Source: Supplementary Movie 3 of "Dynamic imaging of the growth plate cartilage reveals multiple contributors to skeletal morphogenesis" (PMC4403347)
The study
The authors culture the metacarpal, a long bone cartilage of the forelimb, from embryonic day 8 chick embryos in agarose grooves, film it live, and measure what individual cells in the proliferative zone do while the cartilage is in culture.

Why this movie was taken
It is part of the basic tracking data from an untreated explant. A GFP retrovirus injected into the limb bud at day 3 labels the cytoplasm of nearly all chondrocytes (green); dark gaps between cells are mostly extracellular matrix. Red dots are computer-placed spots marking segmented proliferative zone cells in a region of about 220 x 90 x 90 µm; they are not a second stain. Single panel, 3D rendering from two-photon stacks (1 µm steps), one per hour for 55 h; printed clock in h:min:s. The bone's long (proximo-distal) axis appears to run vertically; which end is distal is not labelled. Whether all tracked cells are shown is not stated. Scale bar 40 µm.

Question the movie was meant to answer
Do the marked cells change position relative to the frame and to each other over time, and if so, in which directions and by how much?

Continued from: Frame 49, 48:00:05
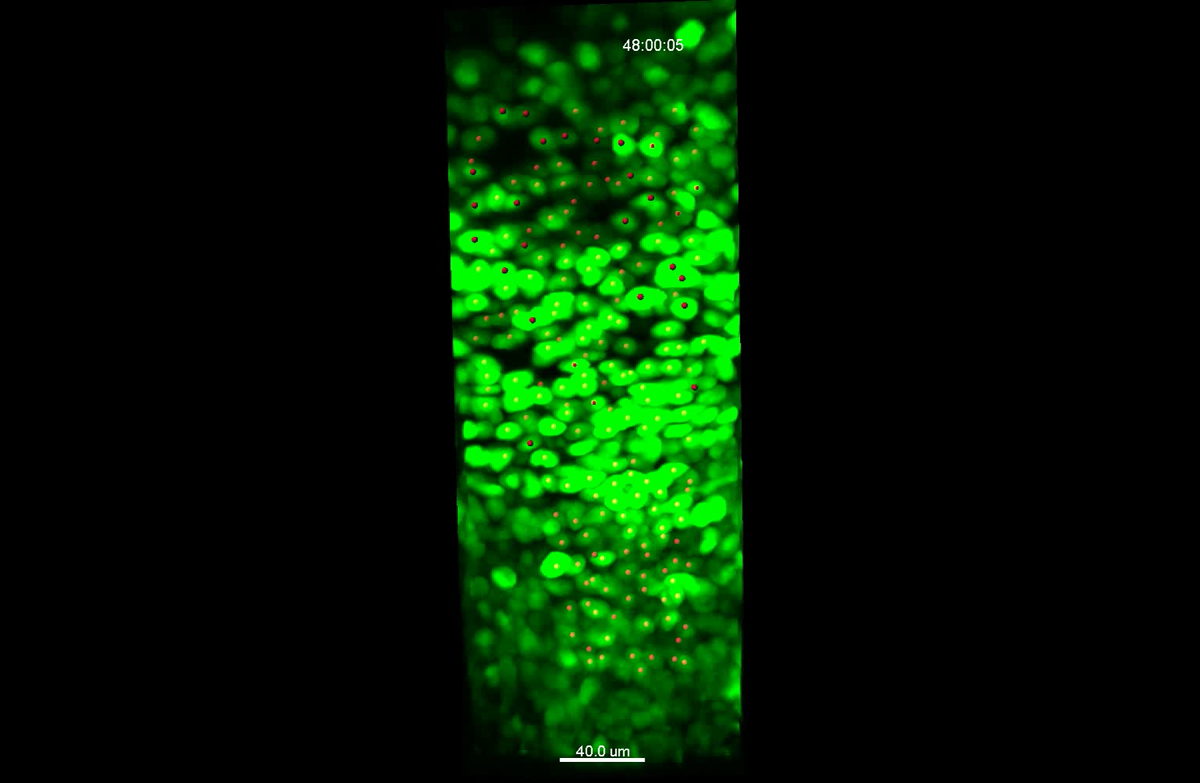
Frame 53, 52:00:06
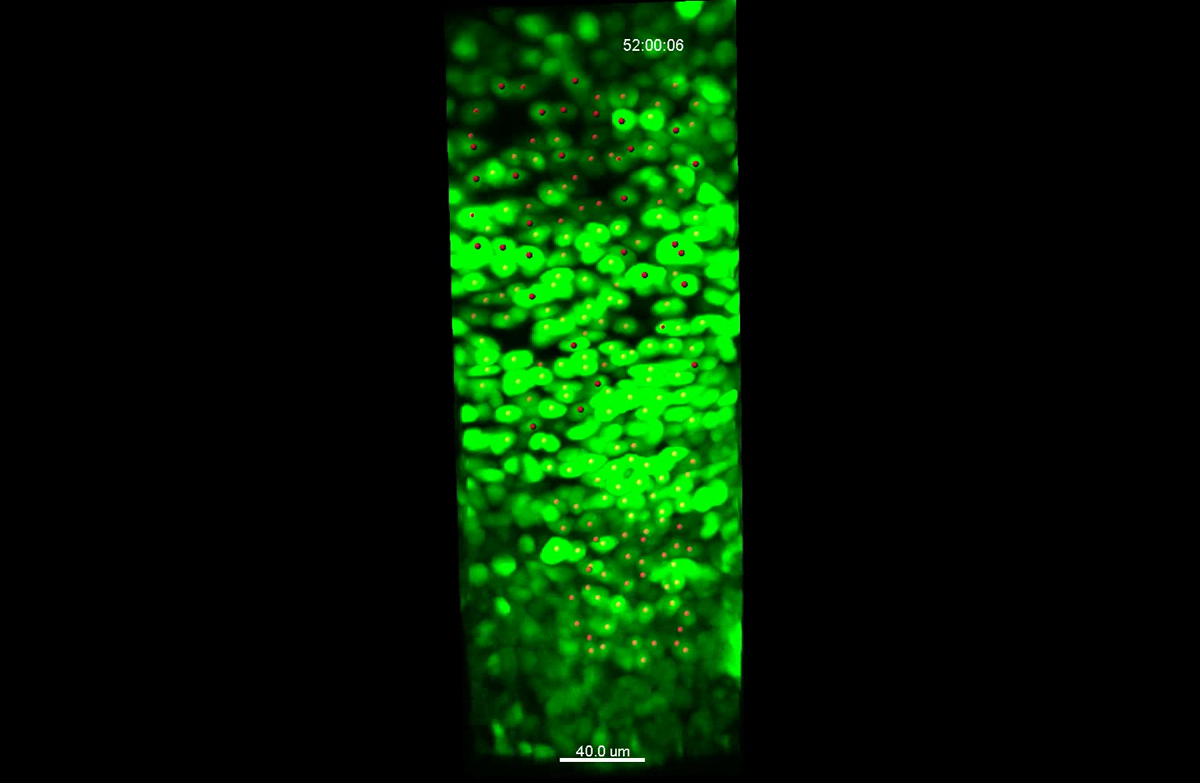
The cartilage is still elongating, slightly faster again, so the mid-culture slowing was not a lasting loss of growth capacity. Marked chondrocytes move steadily toward the dim end, by about 12 µm at that end, 10 µm through the mid-zone, 7–8 µm among the densely packed flattened cells and 5–6 µm at the opposite end. The marked length gains roughly 6–7 µm, nearly 3% in 4 h, with no clear widening.

Separation now includes the dim side, which no longer moves as a block: it reaches about 3–4% in the dim and middle thirds and about 2% in the bright third. The whole zone is therefore probably adding matrix or cell volume, with shared drift on top. A small dark pocket becomes clearer among the strongly GFP-expressing flattened cells, perhaps a matrix gap opening.

Neighbours, including the double-spotted profile and the adjacent round pair near the dim end, stay together, supporting passive carriage. A flattened cell on the dim side of the mid-zone is now clearly two-lobed across the bone axis, as expected of sister cells lying side by side; the authors' division film of this explant marks it as a divided pair. That film also has a cell beside the round pair dividing at 50 h, which is not resolved here.

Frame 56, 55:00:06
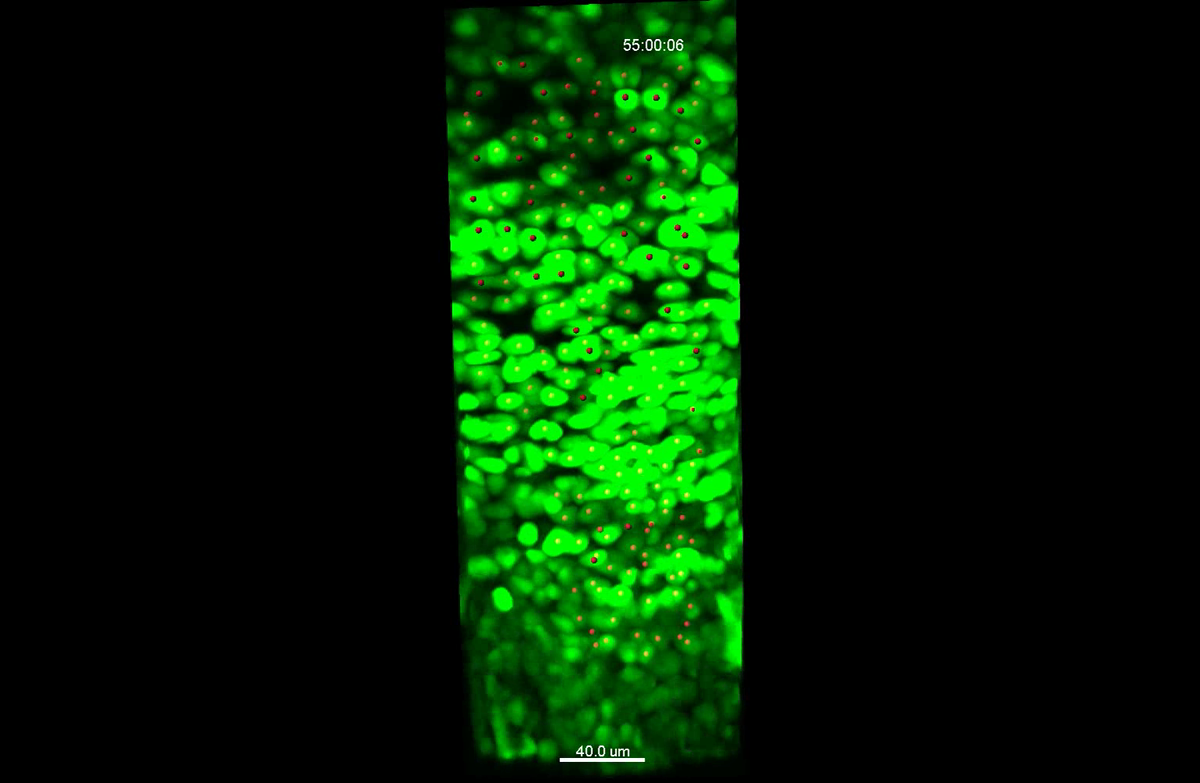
The cartilage is still lengthening from within, now about as fast as at the start. Marked chondrocytes move toward the dim end by about 10 µm there, 7–8 µm through the mid-zone, 5–6 µm among the dense flattened cells and 3 µm at the opposite end. The marked length gains roughly 6–7 µm, or just under 3% in 3 h, with about 1% widening.

Separation grades across the whole marked zone and is greatest in its middle. Distributed matrix deposition or cell enlargement is the likely driver, though tilt could contribute. Over 55 h the marked cells spread by about a third lengthwise and about 15% sideways while neighbours largely keep their order, supporting passive carriage over crawling.

Near the opposite end, two round, strongly GFP-expressing cells beside the tracked region emerge gradually, probably by entering the imaged depth. Entry takes hours, whereas the round cell that vanished by 46 h went within one, so the two events need not share a cause. No new division is resolved; the two-lobed pair on the dim side of the mid-zone stays side by side, without visibly turning into a column.

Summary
Growth plate chondrocytes secrete the matrix that encases them, so matrix deposition and cell enlargement can lengthen the cartilage and carry cells along. In this movie the marked zone lengthens from about 205–210 to 275–280 µm over 55 h, roughly a third, with about 15% widening, more than half of it in the first 7 h, when the whole explant broadens. Lengthening is fast until 14 h (about 2 µm/h), slows from 14 to 20 h, falls to about 0.4 µm/h at 20–34 h, then recovers from 34 h to about 2 µm/h by 52–55 h. Over the whole movie, separation is greatest in the middle of the zone (about 50%) and about 25% at either end; the dim third moves as a block only at 44–48 h. Neighbour groups persist, and many cells stay flattened across the axis, which supports passive carriage over crawling or intercalation. The movie does not separate the shares of matrix and cell volume. Division continues: the authors' division film of this explant marks eight cells that each become a side-by-side pair, although cytoplasmic GFP hides most of these splits here. The late acceleration could include some explant tilt.

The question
Yes. Marked chondrocytes move mainly along the bone axis. Relative to the frame, those nearest the dim end, probably the resting-zone side, travel about 90 µm that way over 55 h; those at the opposite end first move about 11 µm the other way by 7 h, then finish about 25 µm toward the dim end. Relative to each other, the two ends separate by about 70 µm, while sideways shifts are mostly under 10 µm. Neighbours rarely swap order: among close pairs followed throughout, about 2% reverse along the axis and 4% across it. The movie answers this clearly for axial movement and partly overall: depth movement, which bone end is distal, and subtle or slow neighbour exchange are not resolved; in chick metacarpal, intercalation takes more than 48 h (PMC5634781). Frames at 0, 7, 20, 34, 48 and 55 h show it best.

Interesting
First, lengthening slows and then recovers. Chondrocytes may adapt to culture, or late drift and tilt may exaggerate the recovery. I am fairly sure of the slowing, less of the cause of the recovery. Repeat explants with fixed landmarks and three-dimensional tracks, alongside timed matrix labelling, would test this.

Second, GFP falls in and beyond the initially bright end while mid-zone and dim-end cells brighten. Uniform bleaching cannot explain both. Enlarging cells might dilute GFP, stressed cells might lose expression, or tissue might shift in depth. The pattern is clear, its cause uncertain; a constitutive second reporter, volume measurements and a viability dye would help.

Third, several strongly expressing cells or lobes at the margins of the tracked zone lose much or all of their GFP within an hour or two (near 5, 22, 34, 39 and 46 h) while touching neighbours remain. Those near 34 and 39 h resemble mitotic rounding, but the second loses half its GFP and neither yields daughters, so cell death or loss from the imaged depth is more likely. My confidence in death is low; a viability dye and a deeper stack, with a histone reporter imaged more often, would distinguish these.

